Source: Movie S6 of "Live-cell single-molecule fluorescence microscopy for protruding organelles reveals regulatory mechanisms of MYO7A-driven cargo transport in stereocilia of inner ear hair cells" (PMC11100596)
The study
The authors use a dual-view light-sheet microscope (diSPIM) to follow single myosin molecules in stereocilia, the F-actin protrusions on the apical surface of hair cells, in explanted neonatal mouse utricles and saccules, and ask how the motor protein MYO7A behaves there.

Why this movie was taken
Full-length MYO7A is thought to fold back so that its tail inhibits its motor. Here a vestibular hair cell (P2) expresses HaloTag-MYO7A-ΔSH3-ΔM/F2, whose tail is truncated to remove that inhibition. HaloTag is sparsely labelled with the dye JFX554 (0.3 nM) so that individual molecules can appear as spots; only a small fraction of the protein is labelled. The single panel is inverted greyscale: darker means more fluorescence. Any coloured circles are the authors' marks. One plane every 1 s, 100 ms exposure; printed clock 0 to 119 s; imaged at 37°C. Scale bar 5 µm.

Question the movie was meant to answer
How do individual molecules of this tail-truncated MYO7A behave over time in stereocilia?

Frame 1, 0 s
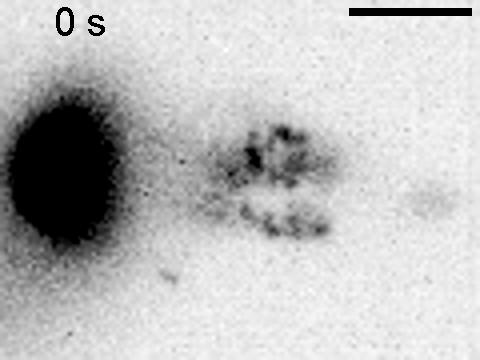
A vestibular hair cell turns head motion into electrical signals through its bundle of stereocilia, rows of protrusions packed with parallel actin filaments whose plus ends point toward the tips. MYO7A is a plus-end-directed motor found with the proteins that anchor tip links, just below stereocilia tips, and the full-length protein can fold so that its tail inhibits the motor (PMC10982375). This movie is labelled as the ΔSH3-ΔM/F2 tail truncation, but the order, timing and marked molecules of its companion movies suggest it is instead the tailless fragment MYO7A-HMM-FKBP without its dimerizing drug (Movie S4), probably mostly single-headed. Either motor should escape tail inhibition. A two-headed motor could walk tipward, while a single-headed one should mainly bind and release.

The cell already holds the motor in two places. The saturated mass is probably the cell body, with a large labelled pool. Several micrometres away, the motor is concentrated in uneven patches within what is probably the bundle, while only weak signal fills the stretch between. One frame cannot show whether motor walked there or bound there. The dense patches probably contain several labelled molecules each; a faint spot outside the bundle, close to the cell body, is a better candidate for one or a few.

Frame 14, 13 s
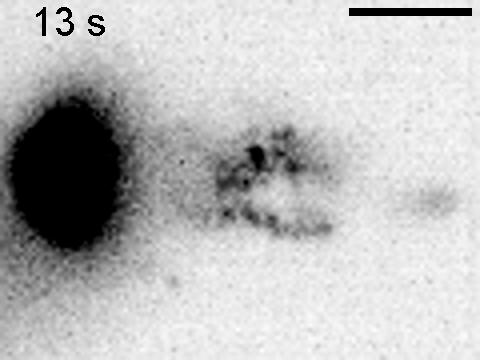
The truncated motor remains concentrated in the bundle, but its distribution there changes within seconds. Along one side, a string of puncta largely holds its course while individual spots change in strength. Across the other side, one strong patch persists while a neighbouring distal patch is strongest at 6 to 11 s and weakens by 13 s. Signal also gathers at the edge facing the cell body from about 11 s, although one fixed pinpoint there, like the one between cell body and bundle, is probably a camera pixel.

Outside the bundle, a faint spot stays at nearly one place. Signal stretches into an oblique line almost 2 µm long through it at 3 s, and at 5 s a spot three to four times brighter appears there for a single frame. This fits motor held on a thin protrusion, visited by other labelled molecules for under about 2 s.

The lasting bundle patches suggest that some motor is retained, probably on stereociliary actin. The changing ones could reflect binding and release, movement along actin, dye blinking or bleaching, or stereocilia shifting through the imaging plane; the nearly constant outline of the cell-body pool argues against a large shift of the whole tissue. No spot can be followed tipward at this crowding, so walking is not yet shown.

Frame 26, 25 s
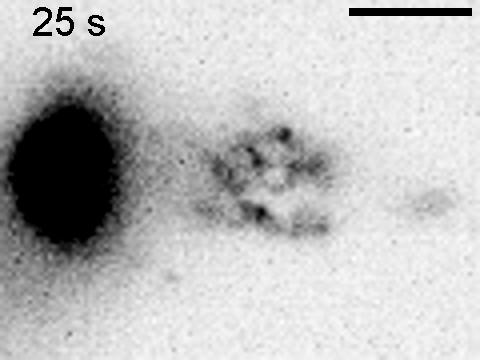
The bundle keeps its motor-rich sites, but the amount of labelled motor in focus at each continues to change over seconds. The dominant patch on one side is compact until about 15 s, stretches into a short oblique rod by 19 s, then weakens. A more distal focus stays strong to about 19 s, fades, returns sharply at the same place at 24 s and is diffuse again a second later, while an outer-edge focus is prominent again at 25 s.

These staggered changes suggest that each site gains and loses signal separately, probably through motor exchange on actin or dye blinking; return in place rules out bleaching alone for the distal focus. The rod could be motor spreading along one stereocilium, or neighbouring stereocilia tilting into the plane. Purified dimers of human MYO7A walk at about 11 nm per second (PMC10982375), so 12 s of walking might cover only about 0.13 µm, too little to pick out here.

The opposite side changes too: its cell-body-end punctum fades while the stretch beside it thickens. Outside the bundle, the faint spot keeps its place and brightens about threefold for one frame at 22 s, another brief visit by labelled motor.

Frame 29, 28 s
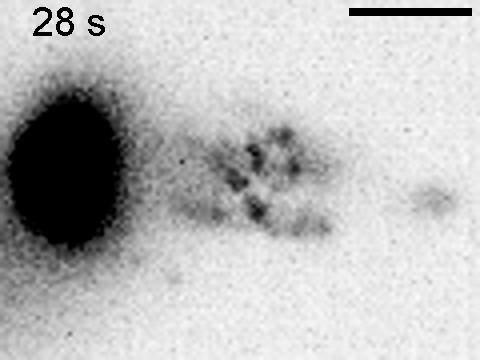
The hair cell keeps its motor at much the same set of bundle sites while the tissue moves slightly across the focal plane. The labelled pool of the cell body looks about a tenth larger by 28 s than at 25 s, and the haze beside it and the faint patch beyond the bundle strengthen with it; a cell body cannot grow that fast. The bundle sites do not follow this common change, so tissue movement explains only part of what happens there. Over the same seconds, the oblique patch facing the cell body gathers at its inner end, nearly 1 µm from its other end. A motor stepping at about ten nanometres per second would cover only some 30 nm.

On the side with the string of puncta, one dense site persists while the stretch nearer the cell body broadens and separates from it. The outer-edge focus weakens, and a distal patch condenses to a spot at 26 to 27 s, then fades. Motor exchange, blinking or sway of single stereocilia could each produce these separate changes. The persistent sites still fit retention on actin.

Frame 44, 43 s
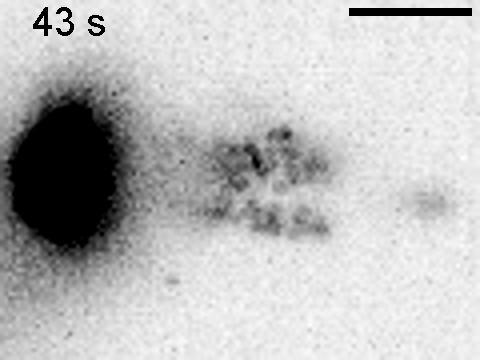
The truncated motor stays concentrated at several sites in the bundle, but the signal at each keeps changing over one to three seconds. The central site weakens by 33 s, strengthens at 34 to 36 s, breaks up at 38 s, then returns as an oblique rod at 40 to 43 s. Recovery in place rules out bleaching alone; local stereocilia movement through focus, blinking or rebinding remain possible. The rod, about 1 µm long, lies across the line from cell body to distal bundle, so it probably spans neighbouring stereocilia. The distal patch fades after 28 s and does not regain its earlier strength.

On the opposite side, the dense site spreads and separates into weaker puncta, while the stretch nearer the cell body thins by 43 s. The cell-body pool broadens until about 33 s and then shrinks, as reversible tissue drift would make it do.

Outside the bundle, the faint spot is present in nearly every frame and keeps its place within about 0.2 µm, probably one or a few retained molecules. Other spots appear about 1 µm nearer the cell body at 35 and 41 s and are largely gone a second or two later. Slow stepping of about 0.15 µm would be barely detectable, so walking is still unproven.

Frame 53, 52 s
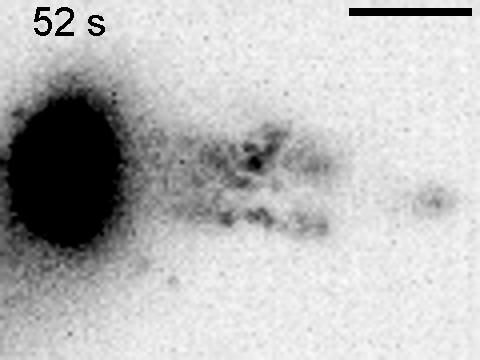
The truncated motor stays at its established bundle sites, and the central rod now looks like at least two separate accumulations. It breaks up at 44 s, merges into a dense patch at 46 s, and resolves by 48 s into two foci about 0.6 µm apart, across the bundle's long axis. The inner focus then dominates at 50 to 52 s as the outer one weakens. This supports motor held in neighbouring stereocilia, whose signals change with focus, blinking or binding, rather than one group walking tipward.

The more distal patch on that side blurs by 50 to 52 s, while the cell-body pool broadens again. That recovery argues against bleaching as the cause of its earlier shrinkage and favours slight tissue movement through focus.

About 4 µm beyond the bundle's dense sites, a faint patch persists and gains a small focus at 52 s. It could be motor at the tips of taller stereocilia, in which case the dense sites may lie on shorter rows or shafts, but its identity is uncertain.

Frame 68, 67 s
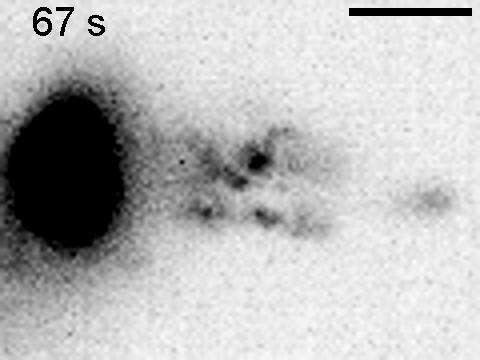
The truncated motor disperses at its central site and gathers again within 15 s, ending almost where it began. The compact focus splits into several spots by 54 s, becomes an irregular chain at 57 to 60 s, then two diverging limbs at 62 s, before a single dense focus returns at 67 s. The site never empties: it loses roughly a third of its displayed signal at 57 s. That suggests a favoured retention site on actin that persists while the labelled motor seen there changes. Exchange of molecules, blinking, or stereocilia swaying through focus could do this. The roughly 0.15 µm distal offset matches slow walking, but the break-up means it cannot be read as a run.

On the opposite side, the punctum nearest the cell body gives way to one about 0.8 µm closer to the cell body. The two positions alternate between 61 and 67 s, so they are probably separate accumulations rather than motor moving against its usual direction.

The faint spot outside the bundle holds its place until 58 s and disappears within a second, an abrupt loss that fits one molecule bleaching or letting go. The far patch sharpens to about 61 s, then weakens by 67 s.

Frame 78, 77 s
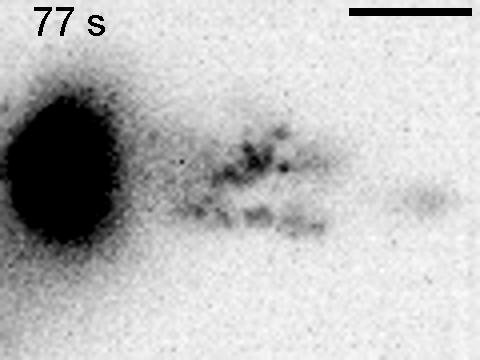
The truncated motor stays at the central site for about 8 s before its signal spreads along the bundle. The dense focus holds its place from 67 to 75 s while weaker spots around it change, then by 77 s it is an irregular chain reaching toward the cell body. That spread runs mostly against the direction expected of a plus-end motor, so it is probably motor in other stereocilia coming into focus, or rebinding, rather than transport.

By 77 s the cell-body pool, the haze beside it and the far patch have all dimmed or shrunk together. A shared cause, such as slight tissue movement through the plane, fits better than motor release.

A small punctum about 1 µm distal to the central site is visible from about 70 s and sharp at 77 s, with no clear displacement. It is probably one or a few retained molecules, although slow walking over 7 s, some 0.07 µm, would be undetectable. On the opposite side, the middle punctum fades at 70 s and a broader patch replaces it, consistent with repeated binding or refocusing.

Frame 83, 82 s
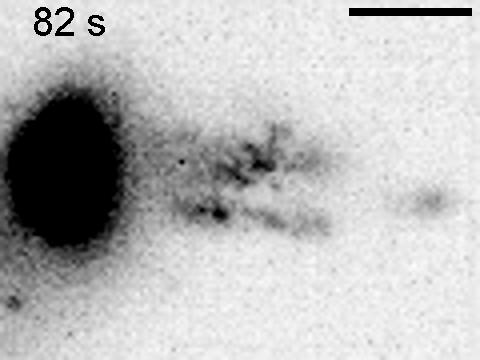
The truncated motor re-forms a dense accumulation at the cell-body end of the opposite side, while signal at other sites disperses or disappears. That end is diffuse at 77 to 78 s, builds into a broad patch by 81 s, and shows a compact focus at 82 s about 0.3 µm farther distally. A shift of that size in 1 s is some thirty times faster than known MYO7A stepping, so a different accumulation probably came into focus or bound. Meanwhile the middle punctum there fades into a streak.

The central site spreads until 79 s, gathers at 80 to 81 s, then opens into limbs again. The small punctum distal to it fades by about 80 s without a visible tipward run, through release, bleaching or defocus.

The cell-body pool broadens and the far patch sharpens again, supporting reversible tissue movement. A spot beside the cell body appears from about 79 s, outside the bundle; it may be a labelled vesicle or aggregate.

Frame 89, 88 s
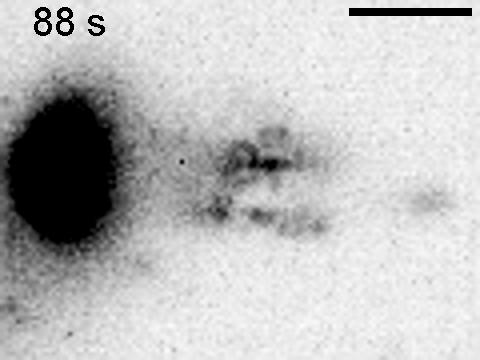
The truncated motor repeatedly reappears at favoured bundle sites without a trackable tipward run. On the opposite side, the dense accumulation at the cell-body end disperses by 84 s, re-forms within about 0.2 µm of its former position by 86 s, then weakens. Farther distally, the punctum seen at 83 s fades, and the one at 87 s lies about 0.6 µm closer to the cell body, so it is probably a different accumulation. Slow walking would cover only about 60 nm in 6 s, in the opposite direction.

The central side holds two foci at 84 to 85 s. The more distal one lies within about 0.2 µm of the small punctum that vanished near 80 s, so either new motor bound at a favoured site or its signal recovered. A bar over 1 µm long then forms at 88 s. Unlike the earlier oblique rod, this bar follows the bundle's long axis, so it could be motor along one stereocilium or staggered tips seen together. Its appearance within 1 s favours refocusing or binding over spread by walking.

The cell-body pool shrinks and the neighbouring spot and far patch fade by 88 s, again suggesting tissue movement, with bundle sites at different depths.

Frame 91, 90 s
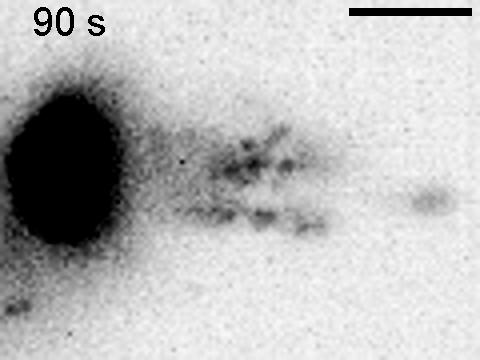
The bar of truncated motor breaks up within 2 s, so it was probably several separate accumulations rather than one continuous stretch along a stereocilium, the first option I gave at 88 s. Its distal part weakens at 89 s while the end nearer the cell body strengthens. By 90 s the formerly densest middle is nearly empty, with foci on either side about 1.3 µm apart. Slow walking would cover only about 20 nm.

An arch about 1 µm across, sharpest at 89 s beside the bar, gives way to a separate spot. Stereocilia are straight, so the arch probably combines neighbouring accumulations, or is a defocus pattern.

On the opposite side, the cell-body-end accumulation thins into a streak, while the middle punctum stays in place and becomes compact, consistent with retained motor.

The cell-body pool, the spot beside it and the far patch recover together, again pointing to tissue movement through focus; binding or release may contribute.

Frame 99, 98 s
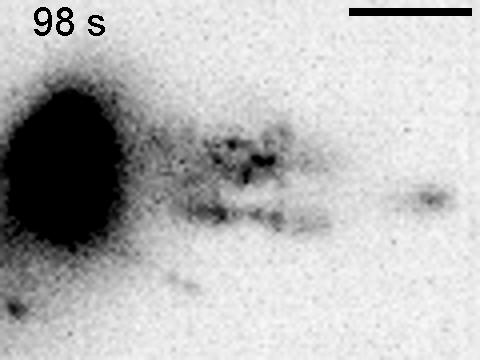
The truncated motor stays at its favoured sites for a few seconds, then rearranges abruptly. The central accumulation gathers into a dense focus by 93 s and holds its place through 95 s, while a smaller focus toward the bundle's outer edge stays within about 0.1 µm from 91 to 95 s. Slow walking over 4 s, some 40 nm, would be hidden in that. By 97 s the densest central point lies about 0.7 µm farther distally. That is the expected direction but more than thirty times too fast, and the outer-edge focus is replaced by one about 0.6 µm closer to the cell body. Opposite shifts in neighbouring foci fit rebinding or stereocilia refocusing better than transport.

On the opposite side, the middle punctum spreads and returns at nearly the same place, while the cell-body-end patch strengthens, supporting local retention.

Outside the bundle, a faint spot at 93 s lasts one frame and gives way at 94 s to a pair about 1 µm apart. The outer member sits where weak signal has recurred since 91 s and stays near there to 98 s, so motor is probably held at a site on a thin protrusion while other molecules visit briefly.

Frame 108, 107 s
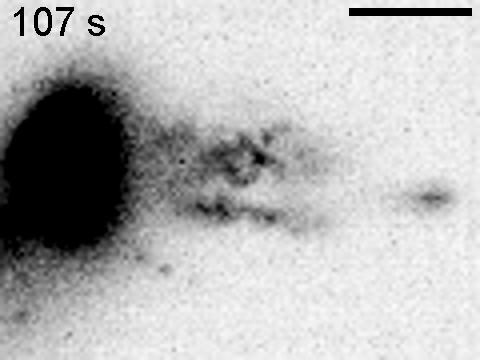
The truncated motor holds its central accumulation longer than in the last interval. The dense focus is compact by 100 s and stays mostly within about 0.2 µm until 106 s. At 102 s its densest point lies 0.3 to 0.4 µm farther distally and is back a second later, too fast and too reversible for walking. The site weakens by 107 s, leaving a broken ring about 1 µm across, probably several neighbouring stereocilia. Slow walking over those 6 s, some 60 nm, would be hidden. A second focus lies about 0.9 µm distal at 104 s but only 0.5 µm at 106 s, so it is not a tipward run. The opposite side keeps its main patches.

The faint spots outside the bundle fall along one oblique line leaving the cell body. The outermost keeps returning to one place up to 106 s, and another near the cell body is present from 104 s, while spots between them at 99 and 104 s last about a frame. That fits motor retained at a few sites on a thin protrusion, with other molecules binding or diffusing through.

The spot beside the cell body fades while the cell-body pool broadens and the far patch sharpens, so these three do not always rise and fall together.

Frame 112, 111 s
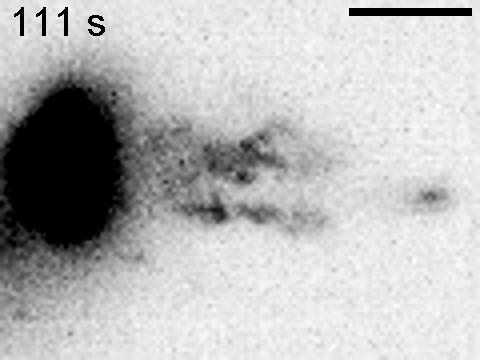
The truncated motor briefly concentrates at the central site and then partly disperses within a second, while the opposite side keeps its accumulation. The distal central focus becomes compact and dense at 108 s, within about 0.2 µm of where it lay at 107 s. By 109 s a curved arc about 1 µm across lies there, and by 111 s weaker puncta are scattered around it, with about a third of the displayed signal gone. Bleaching cannot explain the brightening. The cell-body pool changes little as the focus disperses, so movement of the whole tissue is unlikely to be the cause; a few stereocilia swaying through focus, blinking, or motor exchange could be.

On the opposite side, the cell-body-end patch gathers by 109 s and stays within about 0.1 µm along the bundle through 111 s, consistent with retained motor, though slow walking of some 20 nm would be hidden.

Outside the bundle, the outer faint spot weakens to a smear by 110 s and is nearly gone by 111 s. The one nearer the cell body stays put with only slight fading, so it is probably held there rather than diffusing freely.

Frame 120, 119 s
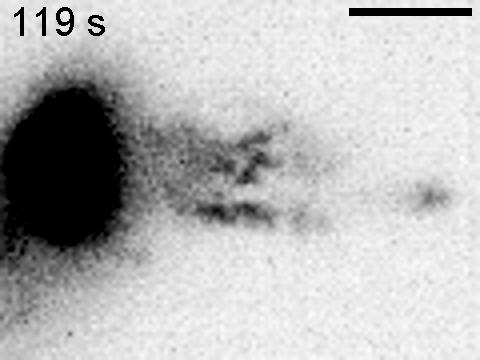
The truncated motor ends the movie still concentrated at favoured bundle sites, without a run that can be assigned to one walking molecule. On the opposite side, the cell-body-end focus keeps its position along the bundle within about 0.1 µm from 111 to 118 s, though it weakens briefly at 113 s, then merges into a broader band as the neighbouring distal stretch strengthens. Slow walking over those 7 s, some 70 nm, would still be near the limit, but the steady position favours motor retained on actin, or steady exchange there.

The central site gathers into a few foci by 115 s, opens into a ring about 1 µm across at 116 s, condenses at 118 s and breaks up within a second. Motor exchange, blinking or sway of a few stereocilia could each do this.

Outside the bundle, the inner faint spot persists at nearly one position to the end, and signal reaches outward from it along the same oblique line at 113 to 114 s. This supports a favoured binding site there, with brief visits beside it.

Whichever truncation this is, motor retained without an intact tail suggests that the remaining fragment suffices to bind in stereocilia, though endogenous partners could contribute.

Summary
MYO7A is a plus-end-directed motor, so an active, processive molecule should move toward stereocilia tips along parallel actin. Here a truncated motor is present throughout the movie in a saturated pool, probably the cell body, and at dense sites on two sides of the bundle, probably held on actin.

The central site flickered but never emptied: an oblique rod at 40 to 43 s, a compact focus from 67 to 75 s, a chain at 77 s, dense foci at 93 to 95 s and 100 to 106 s, and partial dispersal by 111 s. A distal patch was lost after 28 s. The opposite side gained signal near the cell body, holding a focus there from 111 to 118 s. Apparent shifts of 0.5 to 1 µm within seconds went both ways and far exceed the speed of dimerized human MYO7A, 11 nm per second (PMC10982375). The cell-body pool, its haze and a far patch brightened and dimmed together, showing real tissue movement through focus, but the central site did not follow them. Motor exchange, blinking or sway of single stereocilia probably cause its flicker. Recovery at several sites rules out bleaching alone.

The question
The motor is retained at favoured sites and shows no detectable tipward movement. No spot made an assignable tipward run, and the whole bundle pattern shifted by only -14 ± 21 nm (tipward positive) over 5 s, where walking at 11 nm per second would give 55 nm; companion movies with marked walking molecules gave about +70 nm. This tests shared movement and cannot exclude a few walkers hidden in the crowded sites.

The construct is uncertain. The order, timing and marked molecules of the companion movies suggest this is MYO7A-HMM-FKBP without its dimerizing drug (Movie S4, for which the authors report no directional movement) rather than ΔSH3-ΔM/F2. If so, probably single-headed motor binds stereocilia but does not walk, as expected for a motor that needs two heads to step along actin. The companion movie that better fits ΔSH3-ΔM/F2 has one marked molecule that moves about 1.1 µm tipward in 80 s, about 14 nm per second, so tail truncation should not be judged inactive from this movie.

Dense bundle sites probably hold several molecules, so dwell time per molecule there is unknown. A small punctum distal to the central site, seen from about 70 to 80 s and again at 84 to 85 s within about 0.2 µm, showed no clear displacement.

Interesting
1. Bundle signal ends nearer the cell body than it began: the opposite side's distal end lost about two thirds of its displayed signal while its cell-body end roughly doubled. The cell-body pool also looked about 30% larger and the far patch more than twice as strong, so slow tilt or drift is likelier than transport (moderately sure); bleaching may add. Volumetric imaging with a co-labelled actin marker would test it.

2. A patch about 4 µm beyond the dense sites persists from 0 to 119 s. It could be motor at the tips of taller stereocilia, or near the kinocilium (low confidence). Actin and acetylated-tubulin staining of the same cell would separate these.

3. Faint spots outside the bundle lie along one oblique line leaving the cell body. One stayed within a few tenths of a micrometre until 58 s and vanished within a second; others appeared for only a frame or two, at 5, 22, 35, 93 and 99 s. These are the movie's best single-molecule candidates, and suggest long and brief stays on the same thin protrusion, perhaps of a neighbouring cell. A membrane and actin marker, faster imaging and a motor-dead mutant would test whether binding needs the motor.

